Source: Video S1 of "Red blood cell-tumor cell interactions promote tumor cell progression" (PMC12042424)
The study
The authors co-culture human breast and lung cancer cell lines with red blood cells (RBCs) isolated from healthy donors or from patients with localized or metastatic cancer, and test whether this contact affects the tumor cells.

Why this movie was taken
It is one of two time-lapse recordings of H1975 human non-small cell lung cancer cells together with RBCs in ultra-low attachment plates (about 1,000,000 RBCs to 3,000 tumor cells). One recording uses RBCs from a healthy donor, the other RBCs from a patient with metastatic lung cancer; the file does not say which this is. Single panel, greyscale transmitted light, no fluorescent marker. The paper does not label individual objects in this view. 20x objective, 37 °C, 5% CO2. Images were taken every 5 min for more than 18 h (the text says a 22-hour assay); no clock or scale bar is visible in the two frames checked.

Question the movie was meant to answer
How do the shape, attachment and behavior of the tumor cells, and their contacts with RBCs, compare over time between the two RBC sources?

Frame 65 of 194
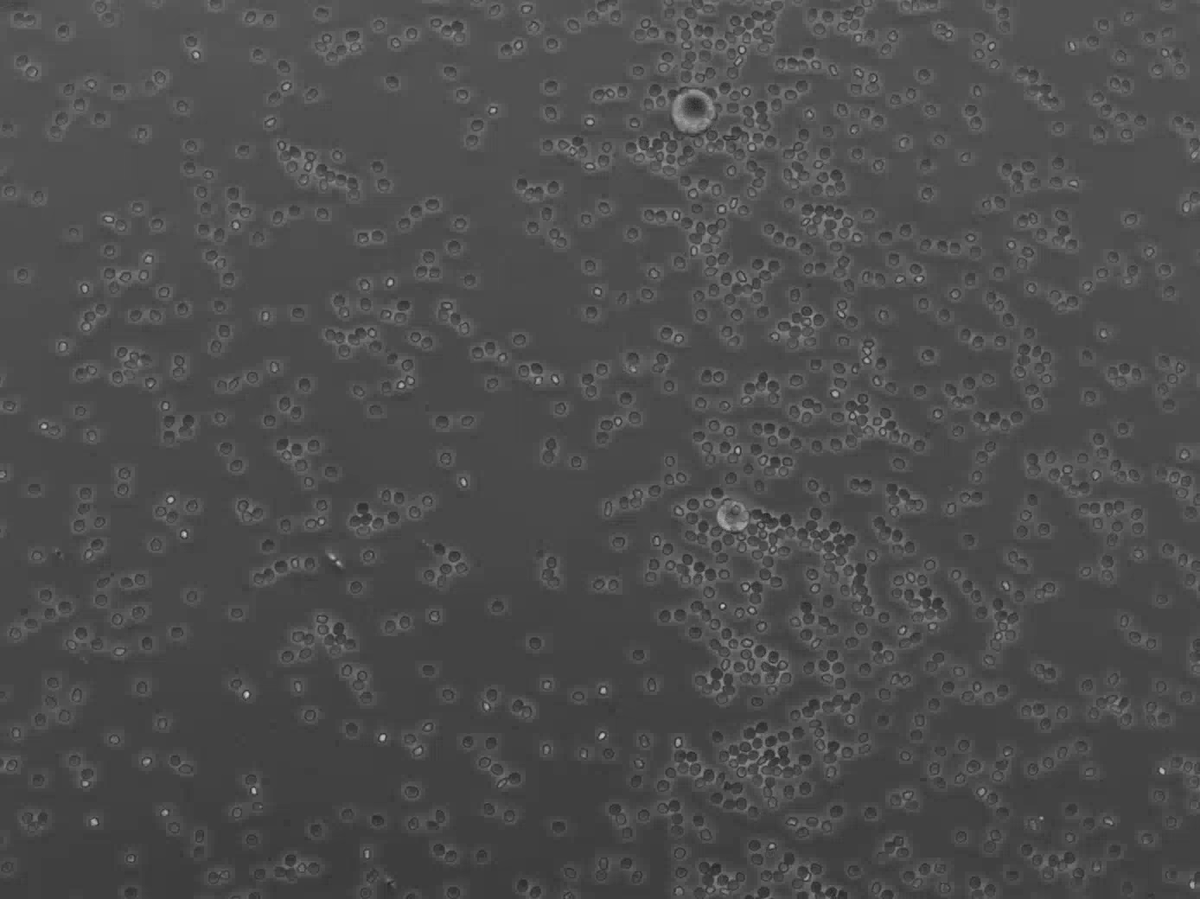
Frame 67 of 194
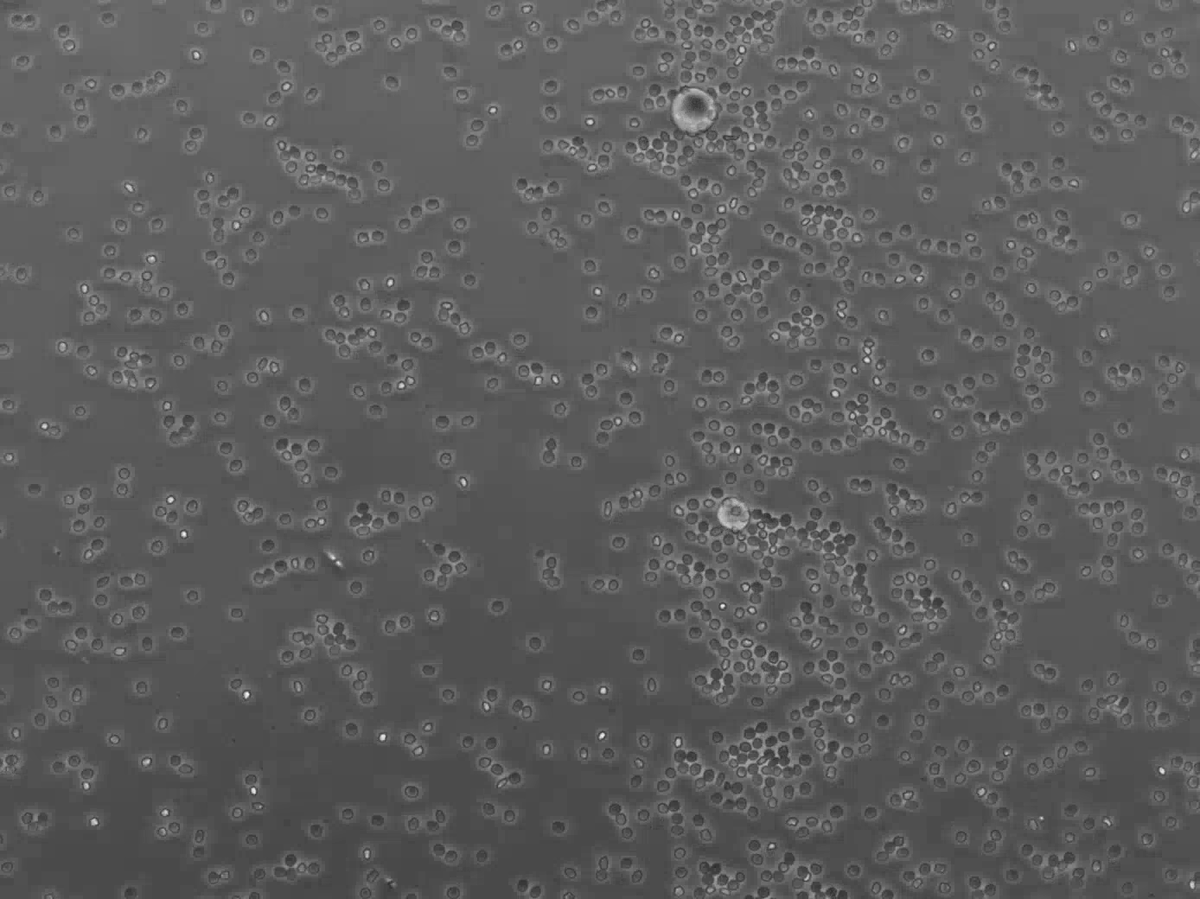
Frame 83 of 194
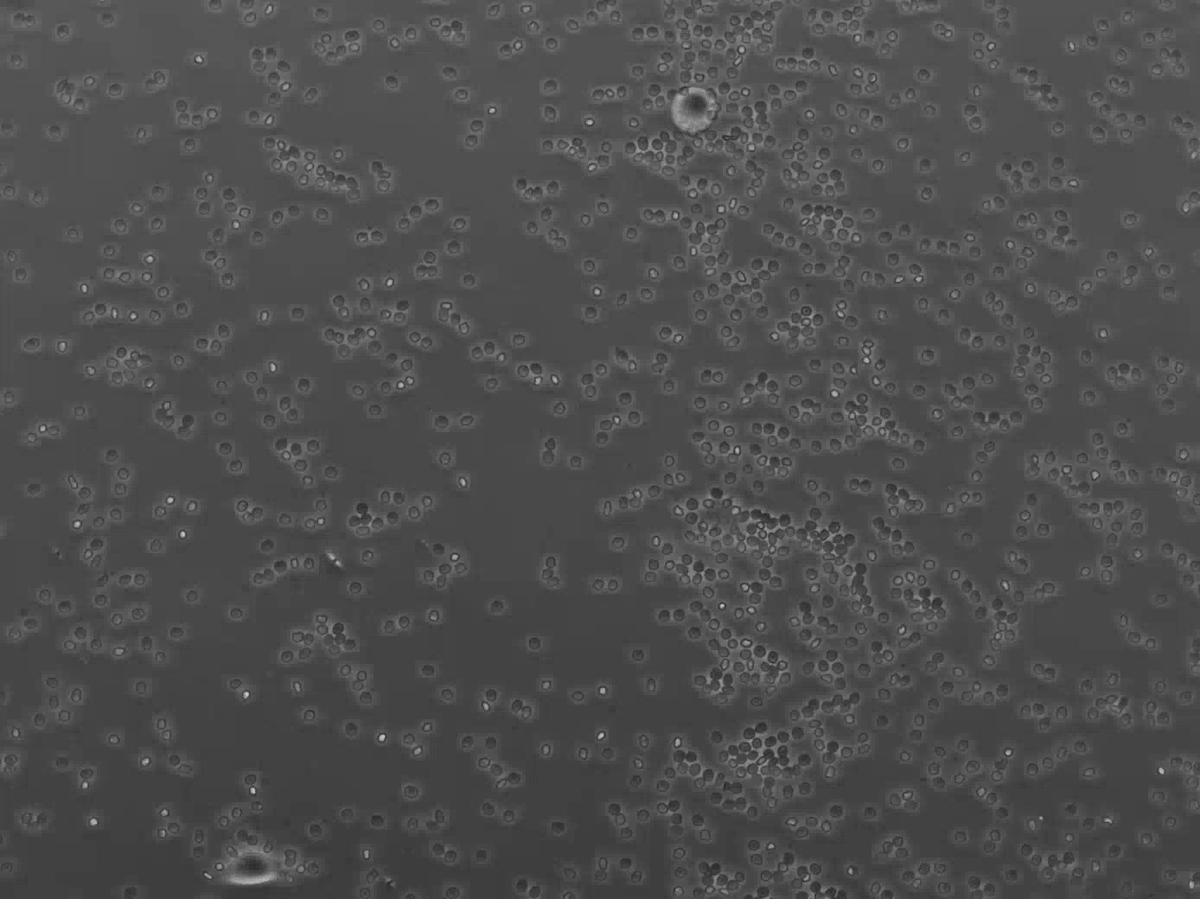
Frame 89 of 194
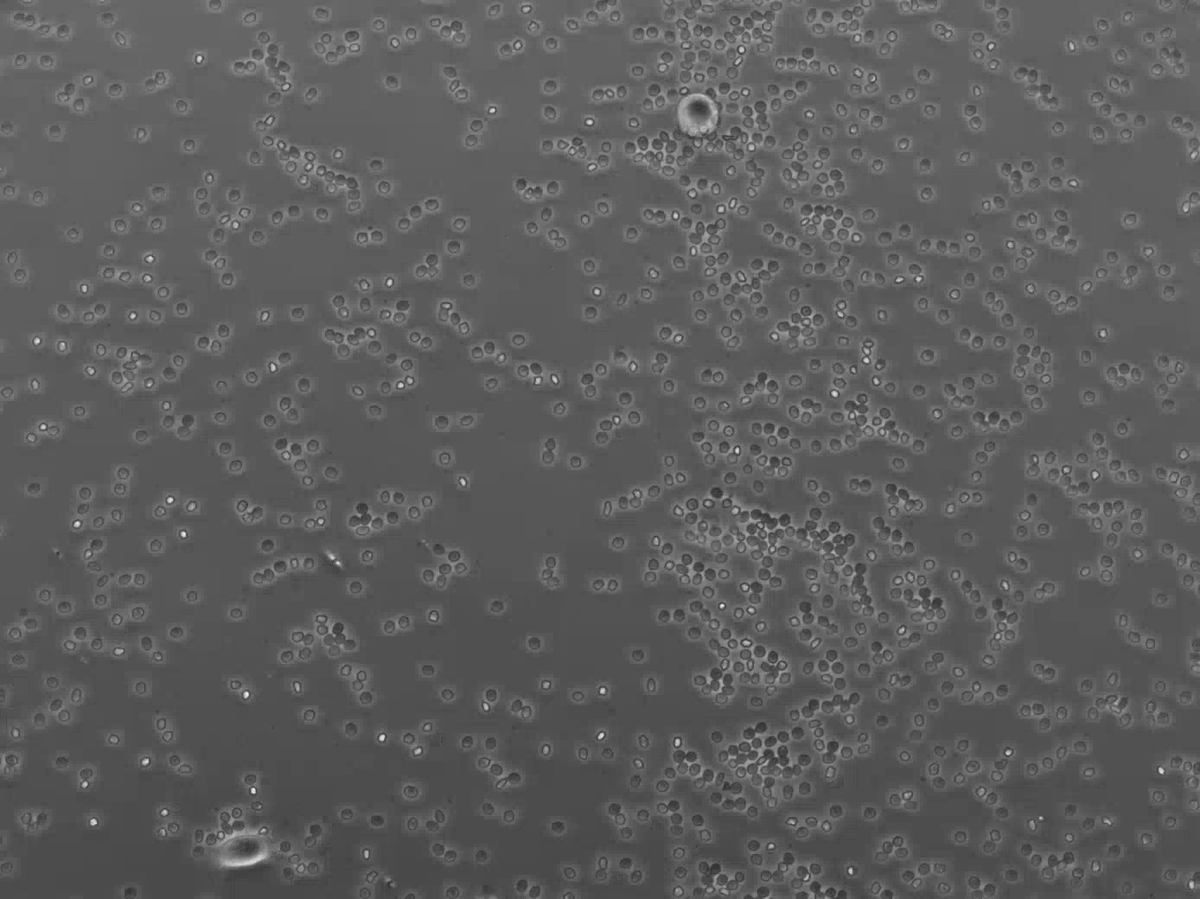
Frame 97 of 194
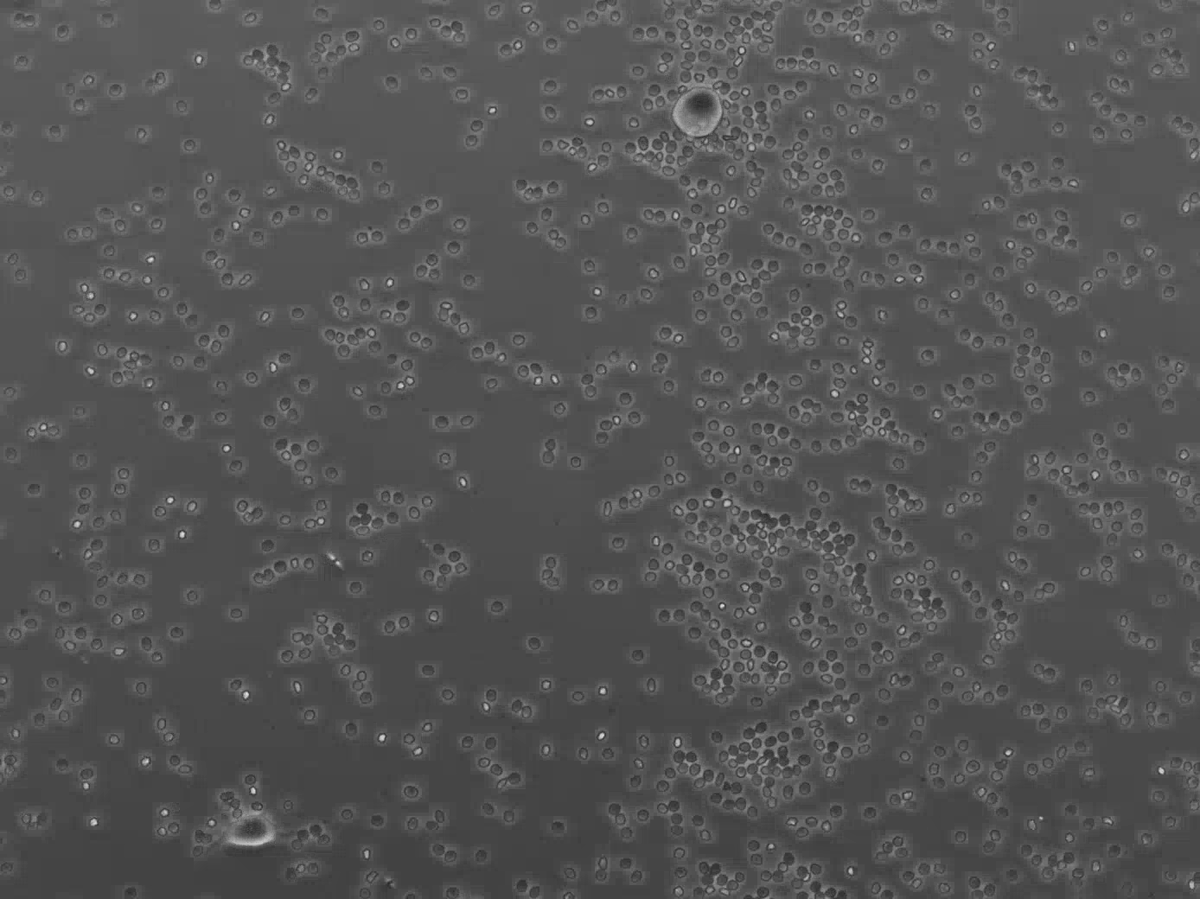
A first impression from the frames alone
A parked round tumor cell loses its spherical form within a few frames and becomes a broad, thin, dark patch among intact RBCs. Seen: after more than 40 frames parked as a refractile sphere, the cell turns ragged, sends out sharply curved edges on one side and then another, loses its halo and leaves a faint patch. Neighboring RBCs shift but stay intact. Both optical views show it, so it is not a focus artifact. Inference: either bleb-driven rupture (anoikis or necrosis) or abrupt spreading under or between RBCs on a surface meant to prevent attachment. The two fates have opposite meanings for the study, and a cell counter reading bright spheres would score both as loss.

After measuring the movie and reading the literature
Round lung cancer cell flattens among red cells
In the healthy-donor recording, one round lung cancer cell sits still among red blood cells for about 50 frames, then throws out broad moving edges and fades into a thin patch within ten frames; late attachment is somewhat more likely than death, but without a dye the movie cannot settle it.

The deciding tests cannot be run: there is no viability dye, membrane or actin label, wash or tumor-cell-only well. What follows rests on the shape and movement of one cell.

Seen. An H1975 cell settles at the edge of the RBC band at frames 15-20 and stays a bright sphere through frame 67. Within ten frames it turns lobed, sends broad curved edges to one side and then another, loses its halo and leaves a faint patch among whole RBCs. The file holds one time series in two optical views, so this is one event, 1 cell. Brightness collapses in both views while three control regions stay flat, and the changing area about doubles. The observation is confirmed.

Fate. The first reader left rupture or spreading open. I lean to spreading, about 55%, over death, about 40%. For spreading: swinging broad edges, renewed change with a fold at 190-194, a second, plainly flattened and moving cell in the same field, and a similar dark patch in the patient-RBC movie. Against it: bleb-like onset, no visible nucleus or outline, and near-stillness at 81-92. In my first version I said the patch changed more than every control. Sampling the whole field shows otherwise: 1 of 594 and 4 of 755 discs on the right match or exceed it, but 35 of 412 and 54 of 550 on the left do, where RBCs are loose. So late change alone does not prove life. A focus test for the cell lying under RBCs failed, and the correlation metric was uninformative in the patient movie.

Paper. Fig. 1E identifies this as the healthy-donor movie; its 11 h still matches frames 57-68 by eye, before the event or at its very start. The text says cells changed after 11 h with patient RBCs but not with healthy-donor RBCs. Late in this field, of 3 scorable tumor cells, 1 is certainly flattened, 1 is this uncertain case and 1 stays round. The flattened one entered from outside the view, so its onset is unknown. Fig. 1D already plots a small fraction of changed cells with healthy-donor RBCs, and cells in the patient movie flatten earlier and in larger number. The main conclusion stands, and densities differ too much between the two movies to isolate donor type.

Blebbing followed by attachment or death is known (PMC6414319). What remains is a caution: the chosen still comes before the change, and such a cell is hard to see without a label.

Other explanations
(1) Bleb-driven death or lysis leaving a ghost, about 40%. FOR: lobed onset, lost refractility, no nucleus seen, activity that fades for about 12 frames; loose RBCs shifting over a ghost can give the late signal. AGAINST: no dense debris; wide swinging edges; new fold at 190-194. (2) Cell crawled or drifted off, about 4%: activity stays at x 710-719, y 520-523 and no sphere leaves. (3) Focus or display artefact, about 1%: neighboring RBCs stay sharp and both views agree. For the contrast between movies, cell and RBC density is a rival to donor type: about six or seven tumor cells against about 40 by eye at the start, and a much denser RBC layer in the patient movie.

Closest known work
Nearest opened: PMC12042424 (source): round-to-adherent change under ultra-low attachment, mainly with patient RBCs; Fig. 1D includes a small HD fraction. Next, PMC6414319 (opened, passages): stem cells bleb, then attach and spread, while those failing to attach bleb apoptotically and die; same pair of fates, other cells, coated surface, no RBCs. Not opened, abstract only: PMC2581916 (edge dynamics in fibroblast spreading) and PMC10690954 (pancreatic spheres adhering to plates). Left as new: the timing in this one HD movie relative to the published still, and how hard such a patch is to see among RBCs. Seven title/abstract searches found no paper on tumor cells spreading under RBCs.

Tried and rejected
Second pass as a repeat: rejected. RBC brightening over the patch as proof the cell lies beneath: failed (near +1.9, far +0.3, far SD 4.1; a pre-event control interval gave +2.3). My first claim that the patch changes more than all controls: withdrawn after whole-field sampling. Same correlation metric as a positive control in the patient movie: uninformative, the spread cell gave 0.344 but RBC-only discs gave -0.018 to 0.735. The live round top cell gave 0.451 and 0.713, so the metric does respond to a moving cell. Raw activity alone as proof of life: not accepted, loose RBCs also move. Exact frame matching of Fig. 1E: by eye only.

